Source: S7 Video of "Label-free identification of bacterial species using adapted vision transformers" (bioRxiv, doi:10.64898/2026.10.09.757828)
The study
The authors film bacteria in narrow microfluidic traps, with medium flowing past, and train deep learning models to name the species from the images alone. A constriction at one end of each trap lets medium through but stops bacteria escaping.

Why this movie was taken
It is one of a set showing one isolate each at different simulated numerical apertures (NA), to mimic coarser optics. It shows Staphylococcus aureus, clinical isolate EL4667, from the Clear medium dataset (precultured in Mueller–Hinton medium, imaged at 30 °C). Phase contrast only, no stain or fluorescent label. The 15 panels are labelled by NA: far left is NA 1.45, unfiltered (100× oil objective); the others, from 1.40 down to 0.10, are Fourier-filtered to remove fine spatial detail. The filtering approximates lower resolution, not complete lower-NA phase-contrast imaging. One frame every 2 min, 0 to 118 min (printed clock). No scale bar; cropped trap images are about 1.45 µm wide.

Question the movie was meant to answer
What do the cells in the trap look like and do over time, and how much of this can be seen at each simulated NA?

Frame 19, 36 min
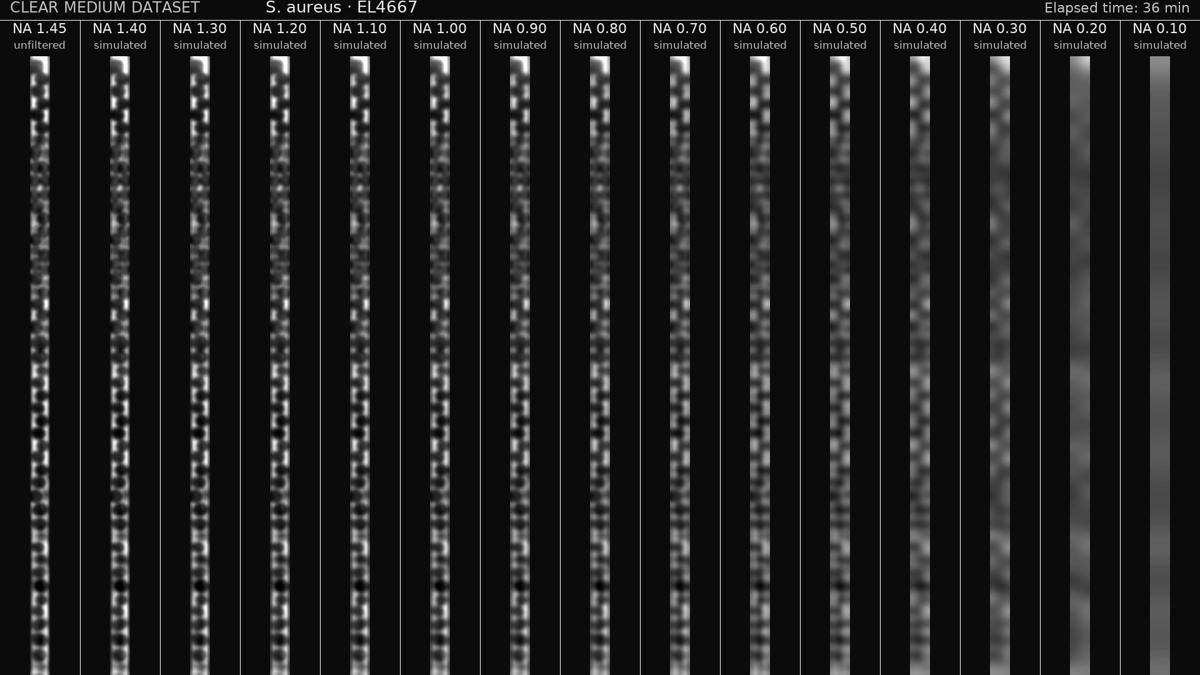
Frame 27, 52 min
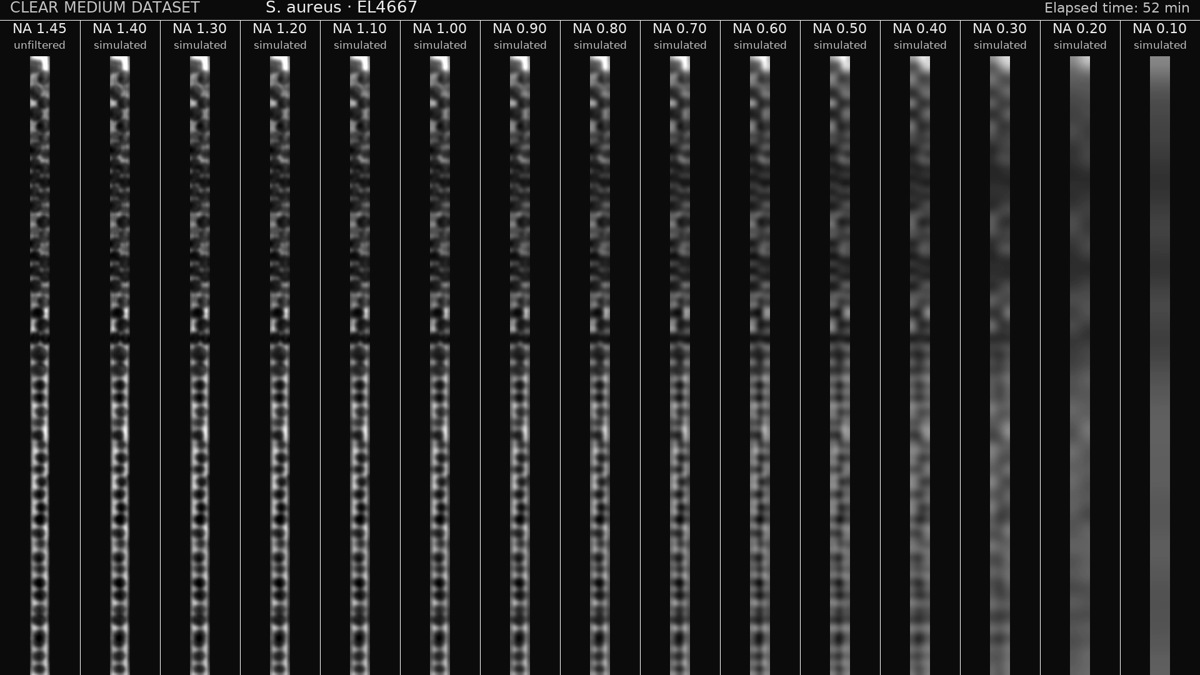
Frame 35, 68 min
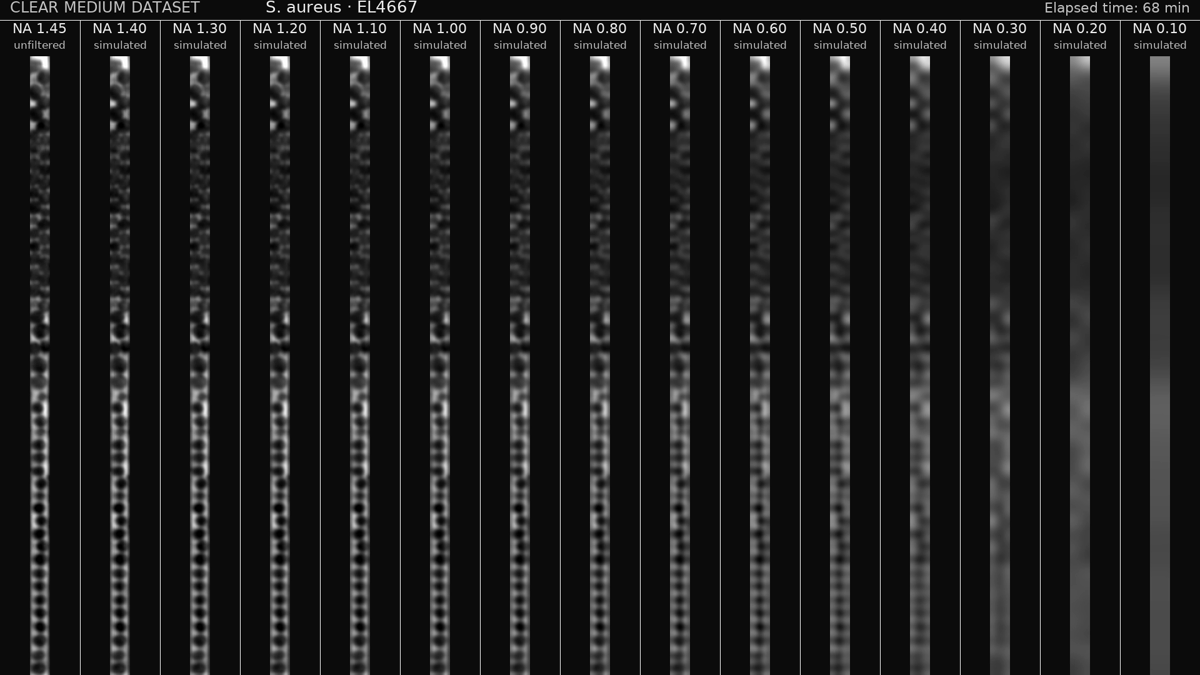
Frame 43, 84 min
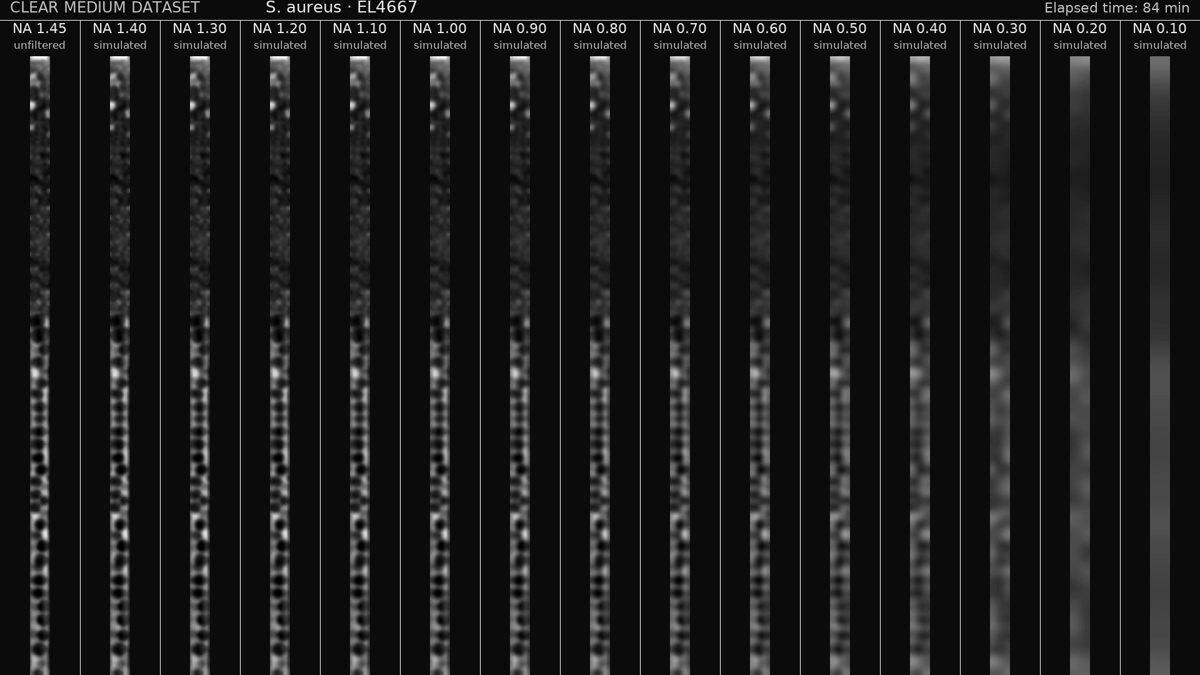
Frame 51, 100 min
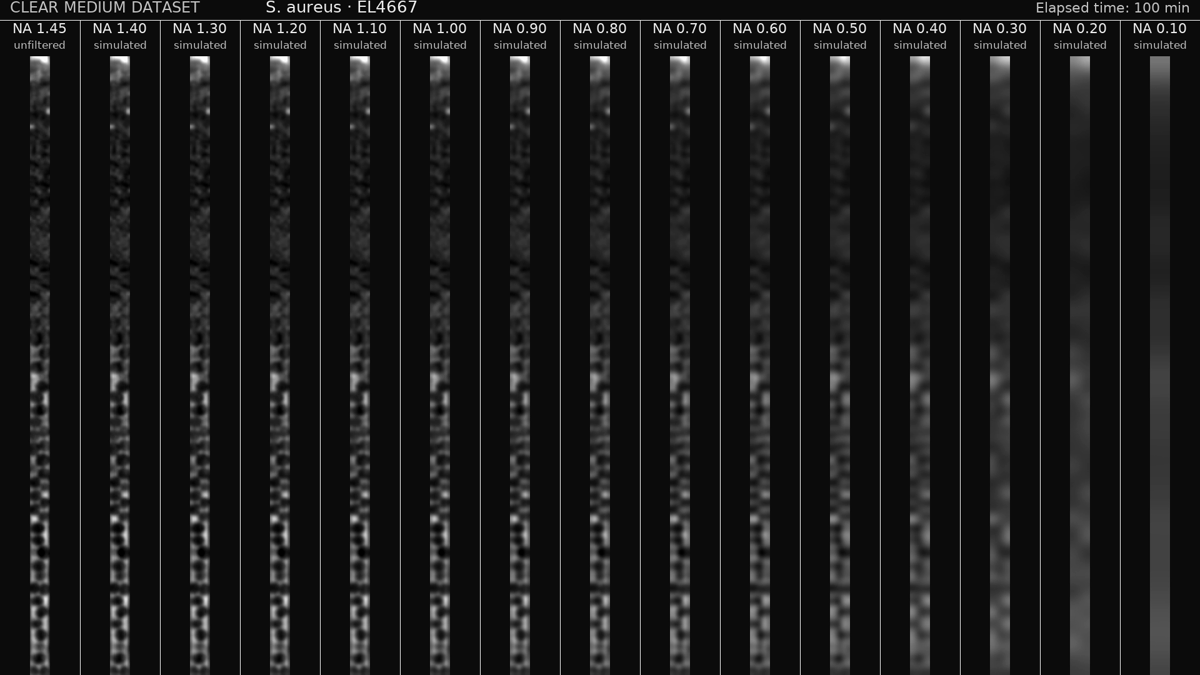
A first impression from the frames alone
A large, pale, channel-wide coccus persists without visible division, then loses its outline in one step. Seen: from about 50 min a round body nearly as wide as the channel, paler and larger than the file cells, sits just outside the crowded zone and stays recognisable to 74 min. At 76 min its outline is gone, leaving a diffuse paler patch, and by 80 min neighbours occupy the place. Inference: an enlarged cell that failed to divide and then lysed would explain both the large size and the sudden contrast loss. A pair or cluster overlapping in depth that slipped out of plane is the main alternative. Lysis with no drug present would be notable and could link mechanical load to wall failure.

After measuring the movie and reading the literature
Pale, undividing Staphylococcus cells vanish, their file collapses
With no drug described, two neighbouring swollen Staphylococcus aureus cells stayed undivided for about 50 minutes, then disappeared within about 4 minutes while the row below slid back into their space, which is best explained by bursting, although no dye tested that.

No dye, z-stack or faster imaging exists here, and I did not count large pale bodies that survive. So the disappearance is seen; rupture is inferred, and its cause is untested.

The 'large pale coccus' is two channel-wide bodies, one behind the other just outside the crowded zone. At about 24 min they look like the halves of a diplococcus. Over the next 50 min neither visibly divides; the inner lengthens from 14 to 18 px and the outer from 14 to 16 px, against a file spacing near 13 px. The outer body fades unevenly (centre grey 36 at 40 min, 67 at 74 min). The inner does not, and a few file cells are as pale, so paleness alone marks nothing.

At 76 min the inner body is replaced by a mottled patch with a dark speck; at 78 min the outer ghost is gone too. The strongest evidence is the neighbours. Cells below move inward by 3-4, 10-11, then 2-3 px (r 0.95-0.99), while cells further out barely move in the first two steps. No other confidently matched step in the movie goes inward by more than 3 px. Cells above move into the same gap, and a spot as bright as empty channel appears by 80 min. Focus and lateral position are steady. I put lysis of both at about 80%.

Two measurements did not help: bright area between fixed landmarks failed to rise, and integrated darkness only paused. Refilling by neighbours could explain this, but so could rearrangement in depth, the main rival. Hidden cells do exist: small ones pop into the file twice just below the bodies. Those events push the file outward, the opposite of the loss.

S1 Video gives one more case in 7 other S. aureus traps. In trap x 899-919 a single pale body persists about 44 min undivided while a neighbour becomes a doublet, then vanishes at frame 41 and cells below step inward 2-4 px. It lies near a free end, so a packing junction is not required. In total, 3 bodies in 2 of 8 traps of one isolate; no rate or prediction follows.

S4 Fig displays the main event without comment; the text, legends and supplements searched do not mention it. S10 Fig was not opened. Drug-free S. aureus lysis with arrest at 30 °C is known in clpX mutants; lysis also follows CxaR loss and GpsB depletion. What remains is a new case in an unmodified clinical isolate, with a long visible phase beforehand.

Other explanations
1) Cells overlapping in depth that rearranged out of plane (about 15%). For: small cells appear abruptly just below the bodies with +11 to +14 px outward steps at frames 12-13 and 31-32, so hidden cells exist; bright area did not rise at the loss. Against: the loss moves the file inward, leaves a void by 80 min, no extra cell is seen to appear, each outline is one smooth disc for about 50 min, and the S1 repeat has the same end.
2) Focus, drift or display artefact (under 2%). Against; the same event in S4 Fig and S1.
3) Intact escape (about 3%). Against: neighbours on both sides keep their order.
Causes, if lysis, that the pixels cannot separate: septum-splitting or autolysin error, spontaneous prophage induction, damage before or during loading.

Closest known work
Nearest: PMC6760813 (passages opened). Phase-contrast time-lapse at 30 °C without drug: 16 ± 6% of cells in S. aureus clpX micro-colonies lysed spontaneously and some cells stopped dividing, linked to premature splitting of incomplete septa. Same: drug-free lysis with arrest at 30 °C. Differs: mutant on a semisolid surface. Left as new: the same kind of event in one unmodified clinical isolate in a trap, with the enlarged body followed for 44-50 min first.
PMC12755775 (passages opened): CxaR loss raises Sle1 and causes lysis; virtually absent in the parent.
PMC6168285 (passages opened): GpsB depletion arrests division and causes lysis; overproduction enlarges cells.
PMC12416834 (passages opened): the group's earlier trap study with S. aureus; no bacterial lysis in the passages found.
PMC5380435 (not opened): impaired respiration raises programmed lysis. PMC12607732 (not opened): wall-stress theory.

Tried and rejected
Packing junction as a required cause: rejected by the S1 repeat near a free end. Whole-file rearrangement: rejected, since the inward step fades to about zero by y 550. Bright-area and darkness budgets as proof of lost material: both failed to show it clearly. Paleness as a unique mark: rejected, some file cells are as pale. S1 trap x 1000-1019 at frames 59-60 (-7 px, 19 windows): whole-column shift, not counted. Other detector hits in S. aureus traps (x 1000-1019 frames 20 and 34; x 1019-1041 frames 6 and 58), and in rod and E. faecalis traps, were not checked by eye and are not used.

